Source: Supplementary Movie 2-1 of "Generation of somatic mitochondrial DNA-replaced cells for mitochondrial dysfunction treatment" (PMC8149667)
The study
The authors lower or remove the mitochondrial DNA (mtDNA) of cultured cells, add mitochondria isolated from other cells to the medium, and test whether the cells take them up and use their mtDNA.

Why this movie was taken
It belongs to a set of four on cells lacking their own mtDNA. PARKIN-overexpressing C2C12 cells (mouse myoblast line) were exposed to antimycin A and oligomycin (A/O) to remove mtDNA, then coincubated with isolated mitochondria. The other three movies omit A/O, the added mitochondria, or both. Single panel: phase image with red overlay; red is DsRed2 marking the added mitochondria. Printed clock 0 to 38 h over 77 frames, about 30 min apart; the label also reads 80 frames and 70 h. Scale bar 250 µm.

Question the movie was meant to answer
How do A/O-treated cells behave with added mitochondria, and where does the red signal go over time?

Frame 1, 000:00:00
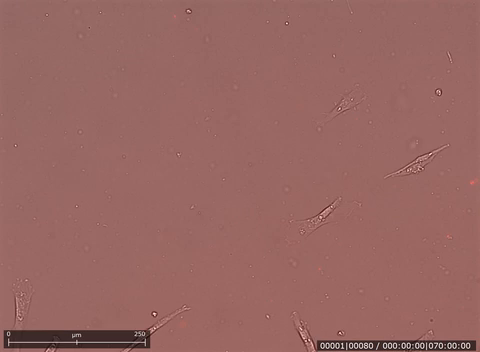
These cells are probably C2C12 mouse myoblasts overexpressing Parkin. The movie's identity is inferred, but it fits a matching set of four: only this movie and one companion contain DsRed2, and that companion shows the rapid growth expected of untreated cells. Myoblasts normally crawl, divide and, when crowded and starved of growth factors, fuse into myotubes. Their mitochondria carry mtDNA encoding core respiratory-chain subunits. Antimycin A blocks complex III and oligomycin blocks ATP synthase, so together they collapse the membrane potential. In other work, PINK1 then accumulates on the damaged organelles and recruits Parkin, which ubiquitinates them for mitophagy, removing mtDNA along with them. Cells treated this way must lean on glycolysis for ATP.

The experiment asks whether such cells internalize isolated DsRed2-marked mitochondria, perhaps by macropinocytosis as proposed for other recipient cells (PMC4868981, PMC4190914), and what follows. DsRed2 tracks the donor protein; it cannot by itself show mtDNA transfer or restored respiration, and it can persist in lysosomes.

At time zero the cells are sparse, attached and polarized: most are spindles roughly 100 µm or more long, and some spread thin, fan-like lamellae, so adhesion and the cytoskeleton are still maintained. Several contain bright granules or vacuoles, possibly autophagic, though phase contrast cannot identify them. The few discrete DsRed2 specks lie mostly on open substrate, away from cell bodies, with no clear uptake yet; the uniform tint is overlay background.

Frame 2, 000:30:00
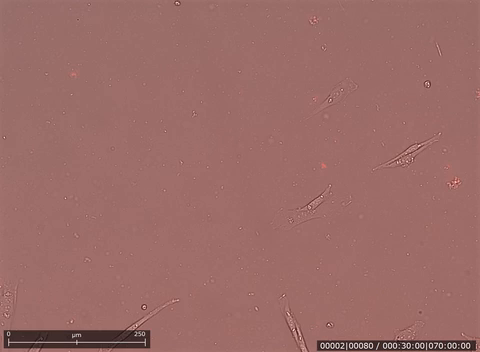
The added mitochondria are probably still settling out of the medium and sticking together. Several DsRed2 clusters now lie on open substrate where there were only a few specks, and the largest, about 25 µm across, is far too big to be a single organelle. Sedimentation of existing clumps into focus would look much the same as fresh aggregation. Clumping matters for uptake: macropinosomes are typically up to a few micrometres wide, so a cell would have to take in small pieces or loose organelles. One cluster lies close beside the uppermost cell, but no DsRed2 is clearly within any cell yet.

The cells still remodel their actin and adhesions despite the presumed loss of respiration. The uppermost cell now has a broad, better-defined lamella at one end and a thin tapering tail at the other, consistent with front–rear polarity. The neighbouring spindle keeps its granular bulge. The common displacement of cells and debris is a stage shift, not migration.

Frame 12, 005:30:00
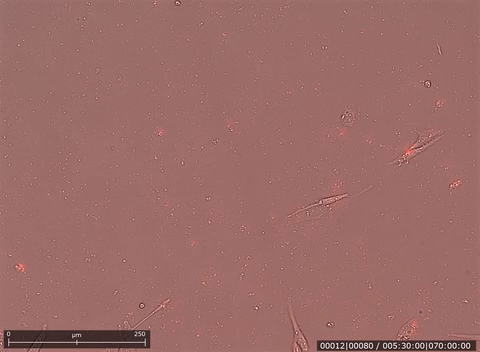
At least one cell is now capturing donor mitochondria. A DsRed2 cluster settled beside the right-hand spindle pair by 1:30, touched it by 2:00 and overlapped it by 3:00. It then stayed with the cells as they changed shape and stretched along their long axis, while a clump on bare substrate nearby barely moved. That suggests binding and pulling by the cell, probably through membrane adhesion and actin flow, perhaps followed by piecemeal uptake. Projected overlap cannot separate surface-bound from internalized material. The cell near the lower right edge also gained a concentrated signal, whereas the cluster beside the uppermost cell did not stay with it, so proximity alone is not capture.

The uppermost cell lost its lamella and tail by 3:00 and has stayed compact, about 30 µm across, without dividing. Energy stress weakening its adhesions is a plausible cause, but ordinary retraction is too. The pair has meanwhile spread a fresh lamella, so responses differ between cells.

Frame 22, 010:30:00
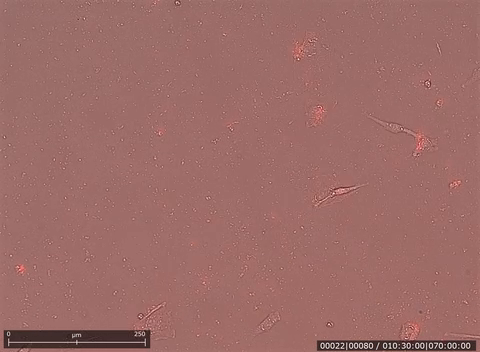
Migration is now bringing cells onto settled donor mitochondria. The compact uppermost cell crawled over the neighbouring DsRed2 cluster by 6:30 and carried the signal about 50 µm away by 10:30, leaving the original spot clear, while clumps on bare substrate stayed put. This weakens my suggestion that its earlier retraction reflected failing adhesion: it can still move, probably on glycolytic ATP. Another cell crawled in from above after 8:00, also carrying DsRed2.

The right-hand pair is sliding from side by side to end to end, still touching. One cell has stretched into a spindle with little signal, while its partner keeps most of the DsRed2, so uptake or binding is unequal between neighbours. The middle spindle shortened, then moved over a nearby cluster around 9:30; by 10:30 only faint, scattered signal remains. A thin, flat cell lies beneath this spindle, so either of them may have taken hold of the dispersed material.

The lower-right cell that gained DsRed2 early has drawn its spread body into a nearly round one, about 35 µm across, with signal over one side. Retraction is clear; whether it is stress or cargo loading is not.

Co-migration shows firm attachment or internalization, probably with actin-driven engulfment of small pieces, but cannot distinguish them. No division is evident.

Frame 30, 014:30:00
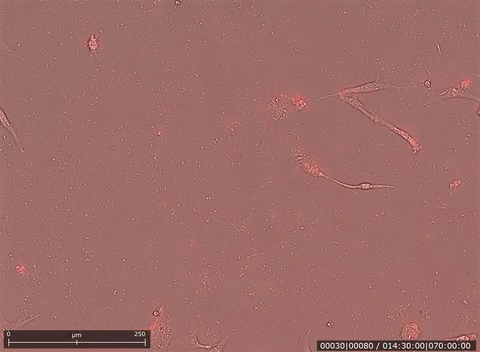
Cells keep gathering donor mitochondria as they migrate, and the clearest case is a cell entering from the right. It showed little DsRed2 at 12:00, reached the nearby cluster by about 13:00, and by 14:00 carried concentrated signal while the original spot was empty. Cell-free clusters elsewhere stayed put, so cells are moving the cargo. Membrane binding followed by partial engulfment is probable, though not resolved.

The formerly compact cell has re-polarized into a spindle about 100 µm long, with DsRed2 mostly toward its rear. This fits rearward actin flow carrying bound clumps, as shown for beads on fibroblast lamellipodia (PMC5299216), or vesicles collecting behind the nucleus.

The right-hand pair has stretched into an end-to-end chain whose upper end touches the spindle's DsRed2-bearing rear. The chain's own signal stays at its far end, so there is no sign of cargo spreading through shared cytoplasm, and contact is not evidence of fusion. The flat cell beneath the middle spindle has slid out from under it, joined only by a thin process. It carried fine, scattered DsRed2 by 11:30–12:00, close to where the settled cluster had been, so it may have broken that cluster up and taken in pieces; fine surface binding would look the same. I saw no mitotic rounding there.

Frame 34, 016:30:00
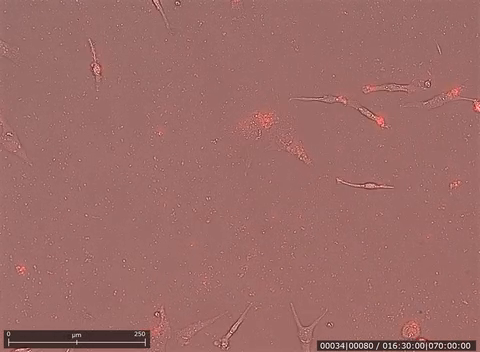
The touching cells are pulling apart, so these contacts were temporary adhesions, not fusion. The upper spindle left the chain by 15:00. Both DsRed2 patches at their junction had lain on the spindle's rear; at separation one stayed on the chain's leading cell, which had shown no signal at that end before, so the contact probably divided or handed over bound cargo. The thin tether between the middle spindle and its flat neighbour held until 16:00, then was gone by 16:30, leaving the spindle shorter on that side, as expected when a stretched process detaches and actomyosin retracts it. The spindle still has little DsRed2, so the tether brought no visible transfer of cargo.

Several cells carry donor mitochondria at the rear. The chain's rear advanced roughly 70 µm with its bright signal still at the tail, and the departing upper spindle also has signal at its trailing end. This strengthens the idea of rearward actin flow sweeping bound clumps backward, though internal vesicles remain possible. Two flat cells that now lie side by side instead show finer puncta across their bodies, one with a bright cluster as well, perhaps dispersal or piecemeal uptake. Cell-free clumps have barely moved, confirming that cells transport the cargo.

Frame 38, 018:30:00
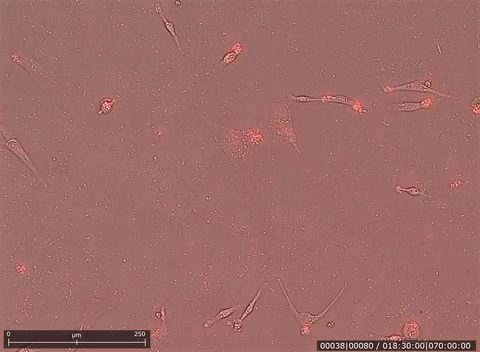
Most migrating cells now carry donor mitochondria at their rear. Two neighbours at the right passed in opposite directions, each with DsRed2 at its trailing end, and the cell that crawled in from the top moved about 80 µm with its clump behind. A shared drift of the medium cannot explain this, so rearward actin flow remains the best guess. The entering cell's clump bulges beyond its body, so much of it is probably still surface-bound.

The two flat cells are separating. Each retains its fine puncta, with a bright cluster on one, so smaller pieces may be internalized, though fine surface binding would look similar.

The chain's front has stalled while its rear advanced about 45 µm, probably by actomyosin contraction, and left a small unlabelled fragment behind, likely torn-off tail. The middle spindle shortened and crawled roughly 75 µm, so shortening accompanied migration rather than collapse. I see no division.

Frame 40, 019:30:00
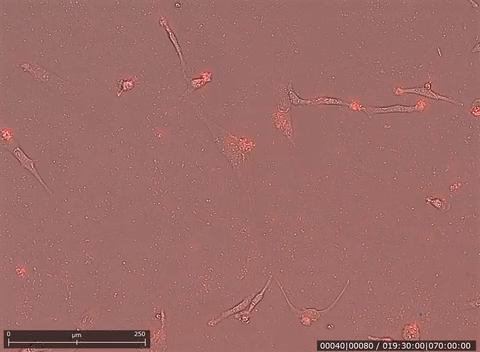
The cells are moving by repeated extension and contraction, with several donor clumps carried along. The middle spindle first stretched forward, then by 19:30 had drawn up its rear into a compact body with a broad front, probably by actomyosin contraction. The cell that came in from the top crawled a further 70 µm or so with its DsRed2 clump still behind. The lower of the two passing cells lengthened until its front touched the chain's DsRed2-bearing tail, without visible cargo transfer.

The V-shaped cell's clump moved from beyond its edge to overlap its body, and the flat cell's bright cluster now overlaps its puncta. This could be an early step of engulfment, but projection cannot separate it from surface binding. Rear placement is not universal: the compact cell at left moved about 50 µm with its weak signal toward its leading side.

The chain opened a gap at 19:00 and then appeared continuous again, so contact may have been remade; fusion is not shown. The DsRed2 patch between its two leading cells stayed with the follower when they parted and spread over its body, leaving the front cell without visible signal. That patch was either the follower's or passed to it at the contact. I see no clear division.

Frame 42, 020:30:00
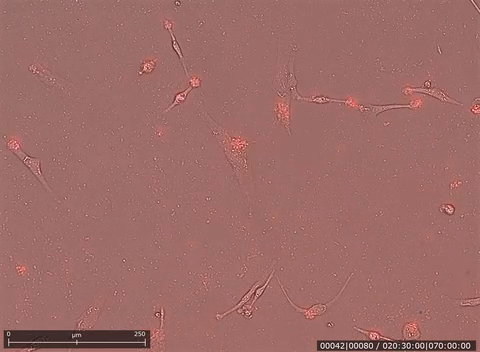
Several cells are now polarizing away from their donor mitochondria, so the clump ends up at the tip of a drawn-out tail. The cell that was compact above the flat cell grew a front process by 20:00, and by 20:30 its body had moved roughly 40 µm while its main DsRed2 cluster followed only about 15 µm on a thin stalk. The two rear chain cells likewise have narrow tails ending in clumps. Beside the chain's bent leading cell, the flat puncta-bearing neighbour has spread a thin front, leaving its DsRed2 as a denser patch toward the rear. Bulky cargo is probably bound at the rear, perhaps also anchoring the tail, although weaker signal over some bodies could be internalized pieces.

The V-shaped cell's body has shifted so that its clump again sits beside it, which weakens my engulfment reading there. The other flat cell's cluster stays at the cell margin as the body narrows, so it too shows no clear entry. The compact cell at left crawled about 50 µm, carrying DsRed2 forward. I see no clear division.

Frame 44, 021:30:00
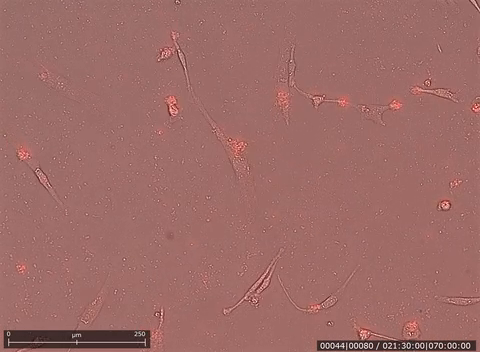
Two cells have now pulled in their long tails and brought the donor mitochondria with them. The cell above the flat one contracted into a compact body, and by 21:30 the DsRed2 clump it had trailed had travelled about 55 µm to sit against or over it. The chain's rear cell held its tail until 21:00, then drew in its clump by about 35 µm and spread a broader front. This slow stretch and quick recoil suggests that rear adhesions released and actomyosin contracted, so any anchoring by the cargo was temporary. Sitting closer to the body may favour uptake, but does not show it.

The flat cell narrowed and sent a process that meets the descending spindle end to end, with no visible DsRed2 transfer. Its cluster stays at the cell margin. The V-shaped cell's body slid about 25 µm along its arms, leaving its clump behind. I see no clear division.

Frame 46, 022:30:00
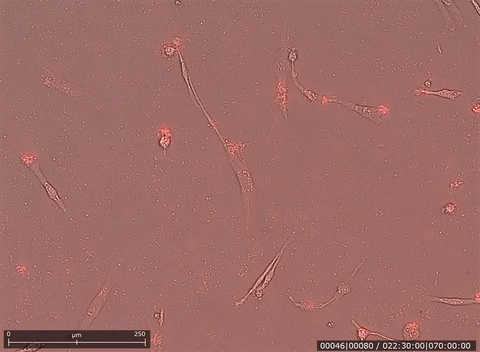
Several cells are still pulling donor mitochondria along as rear cargo, through repeated front advance and rear contraction, and one gathered more. The small compact cell travelled about 60 µm with its bright DsRed2 clump behind and a short process ahead. By 22:30 it had crawled over a small cluster that had lain still on the substrate since about 5:00, so an already loaded cell can meet and probably bind further cargo. The two rear chain cells moved together: their clumps shifted about 25–35 µm, and the last cell's elongated front reached its neighbour's clump with no visible cargo transfer.

The V-shaped cell's body moved a further 35 µm or so along one arm. Its opposite arm shortened, but most of its signal stayed on that trailing arm, so cargo can lag well behind the body. The cell that meets the descending spindle likewise advanced its body while its cluster stayed near the rear, and their connection thinned, probably under tension. Neither supports whole-clump engulfment.

The chain's upper cell shortened into a rounded body on a thin stalk. Retraction seems likelier than mitotic rounding, but later frames must decide; no division is visible. Beside it, the DsRed2 patch lengthened as its cell narrowed, possibly just reshaping, not new uptake.

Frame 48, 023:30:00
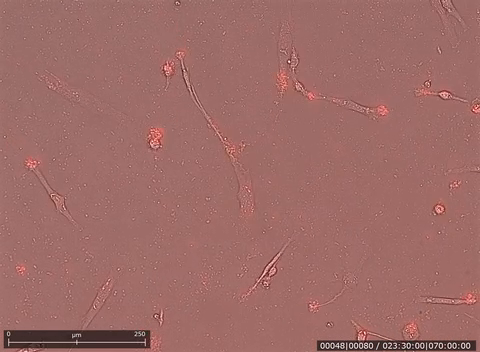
Contact between cells can divide a donor clump, or at least leave each cell with its own share. The compact cell at the tail tip of the descending spindle pulled away by 23:30, travelling about 35 µm with DsRed2 over its body and a short process ahead. The spindle's tip kept a smaller cluster as it drew in about 25 µm. Both cells probably held cargo already, since their signals overlapped before.

The spindle's partner moved its body into the front it had spread, leaving its main cluster behind. A few faint DsRed2 puncta lie over that body, compatible with small pieces internalized, but also with surface binding.

The chain's upper cell has begun to elongate again on a shorter stalk without dividing, which supports retraction over mitotic rounding. The patch on its neighbour shortened while moving forward, so its earlier lengthening was probably reshaping. The chain's rear cell stretched forward while its clump stayed put, consistent with lagging rear adhesion.

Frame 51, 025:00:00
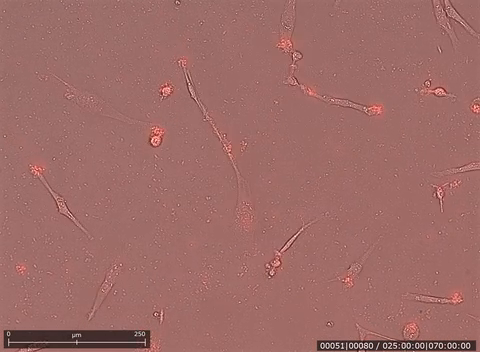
Rear release is again reeling in donor mitochondria. The small cell at lower right recoiled its thin tail, and its DsRed2 clump travelled about 75 µm, mostly within the first hour, to sit against the slower-moving body. Probably rear adhesions let go and actomyosin contracted. The cell beside the chain's stalk advanced its patch about 70 µm, retracting the tail below it last.

Carriage is not always complete. As the spindle's partner narrowed, a small DsRed2 piece stayed on the substrate, so part of that cluster was loosely attached. Faint puncta over its body moved forward with it, which suits internalized pieces better, though firm surface binding remains possible.

The compact cell that had covered the settled cluster has rounded up beside its bright DsRed2 and stopped travelling since about 23:30. The large flat cell at left extended a process to it, without visible transfer. Load and loss of adhesion could both explain the arrest. The small round cell at right polarized and moved about 35 µm to touch a settled cluster. The chain's upper cell shortened again, consistent with repeated retraction. I see no division.

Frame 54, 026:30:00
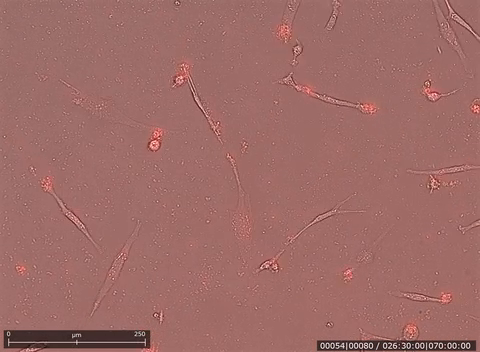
Cell contacts are breaking while cargo stays unevenly shared. The descending spindle and its partner drew apart at their thin junction by 26:30. The partner's body crept about 20 µm onward with its faint DsRed2 puncta, again compatible with small internalized pieces. The chain's upper cell also lost its stalk. These separations argue against fusion, and I see no signal passing across either contact. The compact cell near the spindle's tip instead moved about 30 µm with its DsRed2 to touch that tip.

Reeling in does not guarantee uptake. The small, thin cell in the lower right spread and advanced while its clump lagged, opening a gap of about 45 µm, so most of that cargo was not inside the cell body; a thin tether or loss would both fit. The left spindle's clump did follow, moving about 30 µm and shedding a small piece. The lower-left spindle, with no bright cargo, lengthened from roughly 120 to 200 µm, so such extension does not require much visible donor material. I see no division.

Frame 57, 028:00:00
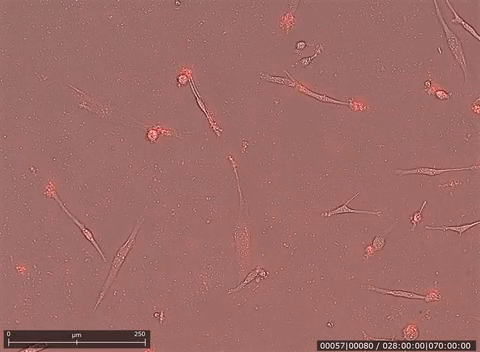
Rear release is again breaking contacts and pulling donor mitochondria along. The two-armed cell kept its tail against the compact cell below until 27:00, then recoiled its tip about 75 µm by 28:00 as its body advanced and one front arm lengthened. Tail adhesion probably failed and actomyosin contracted. The freed compact cell elongated the opposite way; I see no DsRed2 passing between them.

The thin lower-right cell's lagging clump travelled about 60 µm to rejoin the body. It must be firmly tethered, but may still be surface-bound. The arrested round cell's clump was drawn into a streak about 50 µm long beside a process, probably the large flat cell's, that now runs past it, so a second cell may be pulling on that cargo.

A small round cell left the settled cluster below the right-hand spindle, moving roughly 70 µm with DsRed2 over its body while part of the cluster stayed put. That fits partial capture by piecemeal engulfment or adhesion. The spindle's partner likewise carried its faint puncta forward, still compatible with internalized pieces. No division is visible.

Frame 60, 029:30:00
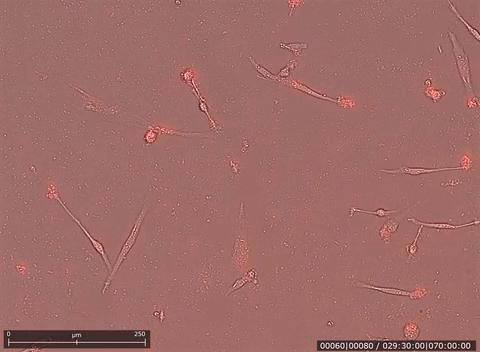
A migrating cell has now probably torn off its tail and lost its rear cargo. The spindle's former partner had a long tail ending in DsRed2; by 28:30 the tail had snapped, the tip had recoiled and a DsRed2-bearing fragment stayed on the substrate, about 70 µm behind by 29:30. Rear adhesion probably outlasted the membrane as actomyosin pulled. The faint puncta stayed over the body, strengthening the view that they are held separately from the rear clump, perhaps internally. The compact cell at its front now shows more DsRed2; overlap, pickup or focus could explain this, so transfer is unproven.

Elsewhere, cargo still follows its cell: the right-hand spindle drew its rear clump into view as it moved about 25 µm. A small DsRed2-bearing cell touched a neighbouring spindle's tip, then crawled about 40 µm away on a stretched tail. The two-armed cell slid its body about 70 µm along one process and resorbed a side branch without bright cargo. I see no division.

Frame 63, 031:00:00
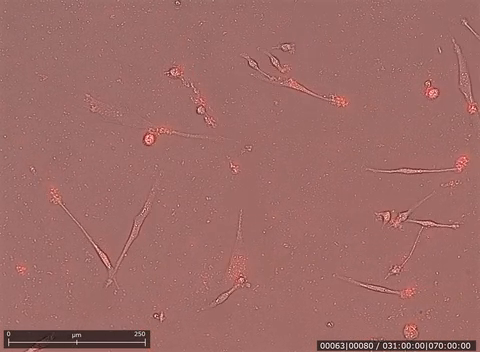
Tension across cell contacts is stretching some cells while others contract, and donor mitochondria mostly stay at the rear. The small DsRed2-bearing cell at lower right crawled a further 50 µm or so, lengthening the tail that still holds it to the spindle. That spindle drew in its far end by about 40 µm, mostly within the first half hour, so rear adhesion probably failed there. Two small cells beside it then overlapped; one contracted into a compact body, though which is which is uncertain.

The compact cell in front of the spindle's former partner stretched away with its clump left at the contact. The partner's puncta look denser as its body narrows, so concentration of existing cargo explains this as well as transfer.

The descending spindle, still joined to the compact loaded cell at its tip, contracted its body into a small round bead and became beaded toward that cell. Retraction or early degeneration could do this as the two cells pull on each other. The upper-right cell, which has been losing its processes since about 27:00, has rounded completely by 31:00 with bright DsRed2 over and around it; such loaded cells may be detaching or stressed. I see no division.

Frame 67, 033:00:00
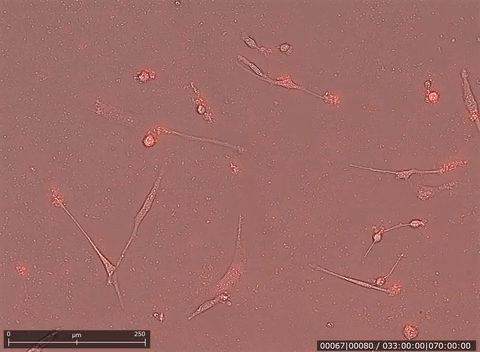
Cells keep breaking contacts by tail failure and contraction, and donor mitochondria leave with both partners. The small cell's long tail held to the lower-right spindle until 32:30. By 33:00 it had let go, with its tip recoiled about 60 µm, and the spindle had drawn in its far end by a similar amount, probably as adhesions failed under actomyosin tension. The two overlapping cells beside it parted by 32:00, each with DsRed2. One slid its body about 70 µm along its process toward a settled cluster, so a process can set the later path of the cell body.

The beaded link between the descending spindle and the compact cell at its tip broke, and that cell moved about 55 µm away as a rounded DsRed2-bearing body. The spindle stays beaded and stationary, so it may be strongly retracted or degenerating.

The long spindle's clump stretched into a streak along its process, suggesting a deformable aggregate pulled by the membrane. The former partner's puncta still followed its body, compatible with uptake. I see no division.

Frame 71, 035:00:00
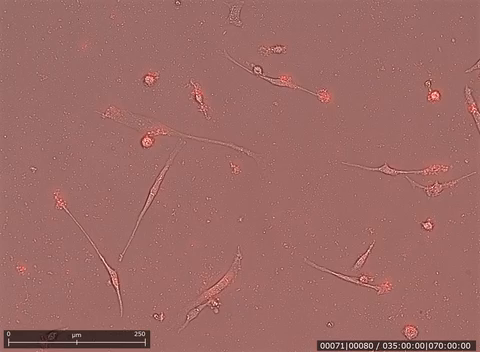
Cells are breaking contacts and drawing in tails, and cargo can stay behind. At the top, one cell detached, moved about 55 µm and flattened, leaving DsRed2 puncta that its compact neighbour had covered by 35:00. This could be pickup of abandoned material, unless the puncta already belonged to the neighbour. The spindle's former partner thinned its tail, then recoiled the tip about 55 µm, mostly in the last half hour, probably as rear adhesion failed under actomyosin tension. Its puncta followed the body, again compatible with internalized pieces.

The linked small cells at right separated by 33:30. One stayed compact, while the other crawled about 50 µm and became a spindle, leaving most of its DsRed2 behind as faint puncta on the substrate. The two long cells meeting in a V also parted, with no visible DsRed2 transfer.

The beaded spindle near the flat cell re-elongated, so degeneration looks less likely. The granular cell at right grew opposing processes, showing active repolarization. An overlapping cell on the upper spindle rounded up; retraction or early mitosis remains possible, but I see no division.

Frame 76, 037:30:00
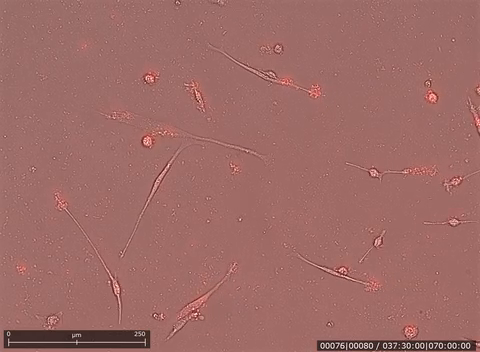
The cells are still rebuilding their polarity 37 h into the movie. The round cell at right was compact until 36:00, sprouted processes by 36:30, and by 37:30 had two opposite arms while its body moved about 50 µm. Its granular neighbour shortened one arm to a branched stub and advanced the other way. Above it, the long spindle's body rounded between thin processes and moved about 25 µm; its DsRed2 clump stretched along the process, so the aggregate again deforms with the membrane rather than being engulfed whole. Narrow bodies on thin arms probably reflect contraction with lateral adhesions lost, though energy stress cannot be inferred without the controls.

The small lower-right spindle broke its tail contact with the neighbouring cell by 37:30.

The rounded cell on the upper spindle flattened without dividing, which favours retraction over mitosis. At the top, the compact cell has rounded up beside the DsRed2 puncta it had covered, so that overlap was probably not stable pickup.

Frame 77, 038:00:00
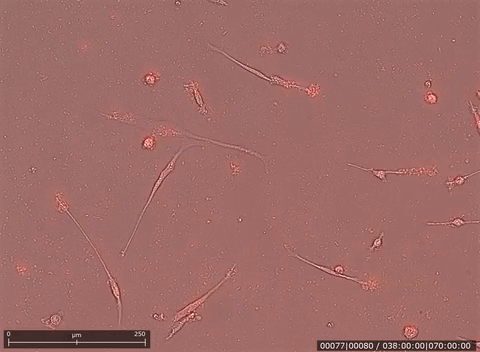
Cells are still contracting tails and repositioning their bodies at the last printed time point. The small lower-right spindle drew its freed tail in by about 30 µm, as expected when adhesion fails under actomyosin tension. The long spindle's rounded body spread into its side branch and shifted about 10 µm toward its DsRed2 streak, which stayed largely in place. On the upper spindle, the overlapping cell elongated into the DsRed2 patch, again favouring retraction and respreading over mitosis; overlap does not prove pickup. The two overlapping cells near the bottom are now more distinct, each with signal.

Over 38 h, these presumably respiration-poor cells stayed motile and gathered donor mitochondria, but most bright cargo remained in clumps at cell ends or around rounded, immobile cells. Finer puncta over bodies are the best candidates for uptake. I saw no clear division. The companion movies tie this to A/O rather than to the added mitochondria: A/O-treated cells without donor mitochondria also fail to multiply, while untreated cells crowd the field with or without them. Restored respiration cannot be judged here.

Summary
Cells treated this way should lack mtDNA-encoded respiratory-chain subunits and rely on glycolysis, yet here they kept crawling and reshaping. At 0 h a few spindle or fan-shaped cells lay among scarce DsRed2 specks. Donor mitochondria then settled as clumps, and by 3:00 at least one cell had bound a cluster. From 6:30 to 14:30 migrating cells ran onto settled clumps and carried them off, while cell-free clumps stayed put. From about 16:30 much of the bright cargo rode at cell rears, often at the tip of a long tail; repeated tail recoil, probably by actomyosin contraction, reeled it in (21:30, 25:00, 28:00). Some cargo was shed with tail fragments (29:30). Contacts formed and broke without clear fusion; most passed no visible cargo, but patches at a few junctions were divided or ended on the other cell (15:00, perhaps 19:00 and 23:30). Some loaded cells rounded up and stopped moving. At 38 h most bright signal remained in clumps. More cells occupied the field, some by migrating in; I saw no clear division.

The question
The movie answers this partly. The cells survive in part, migrate, stretch and contract. DsRed2 goes from scattered specks (0 h) to substrate clumps, then onto cells (3:00–14:30), and largely to their rear or tail tips (22:30, 29:30, 38:00). Fine puncta over flat cells (11:30–16:30) and over the spindle's former partner (23:30–35:00), which followed its body, are the best evidence for uptake. Projected overlap cannot separate internalized from surface-bound material, and DsRed2 does not report mtDNA or respiration.

The companion movies, one field each, add two points. A/O-treated cells fail to multiply even without donor mitochondria, while untreated cells crowd the field with or without them, so the growth arrest goes with A/O and the added mitochondria did not visibly lift it by 38 h. In other ρ0 cells growth needs added uridine (PMC5634993); its presence here is unknown. Untreated cells carry DsRed2 mostly over their bodies, and the field's total signal falls by roughly 70% between 20 and 36 h as they multiply; here it stays nearly level and clumped. This fits the authors' caption that mtDNA deletion suppresses internalization, though dilution by division would also lower signal per cell, and fading or cells leaving the field could contribute. The clock stops at 38 h, so any later recovery is unseen.

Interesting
Cells collect large clumps at their rear, while finer puncta follow the body. Rearward actin flow carries bound beads back over fibroblast lamellipodia (PMC5299216) and may sweep cargo here while small pieces enter. The pattern is fairly certain but has exceptions; the mechanism is a guess. Coincubation with size-matched inert beads, F-actin imaging and quenching of surface fluorescence would test it.

A torn tail left DsRed2-bearing material on the substrate (28:30–29:30), and at 15:00 part of one cell's rear signal stayed on a neighbour after they parted. Cells may lose donor mitochondria this way, and neighbours may acquire them. Loss is likely; reuse is unproven, since an apparent pickup at 35:00 did not hold. Labelling recipient membranes and following fragments at higher magnification would show whether they are cell-derived and who takes them up.

At least four DsRed2-rich cells rounded up and then hardly moved: at lower right from about 11:30, one that had covered a settled cluster from about 24:00, at upper right from about 31:00 and at upper left from about 33:30. They were spread or migrating before, so they are cells, not debris, and none divided. The A/O-treated cells without donor mitochondria stayed spread or spindle-shaped, so heavy cargo may add to the stress; with one field each, confidence is low. Nuclear, caspase and membrane-integrity dyes, compared across the four conditions, could decide.

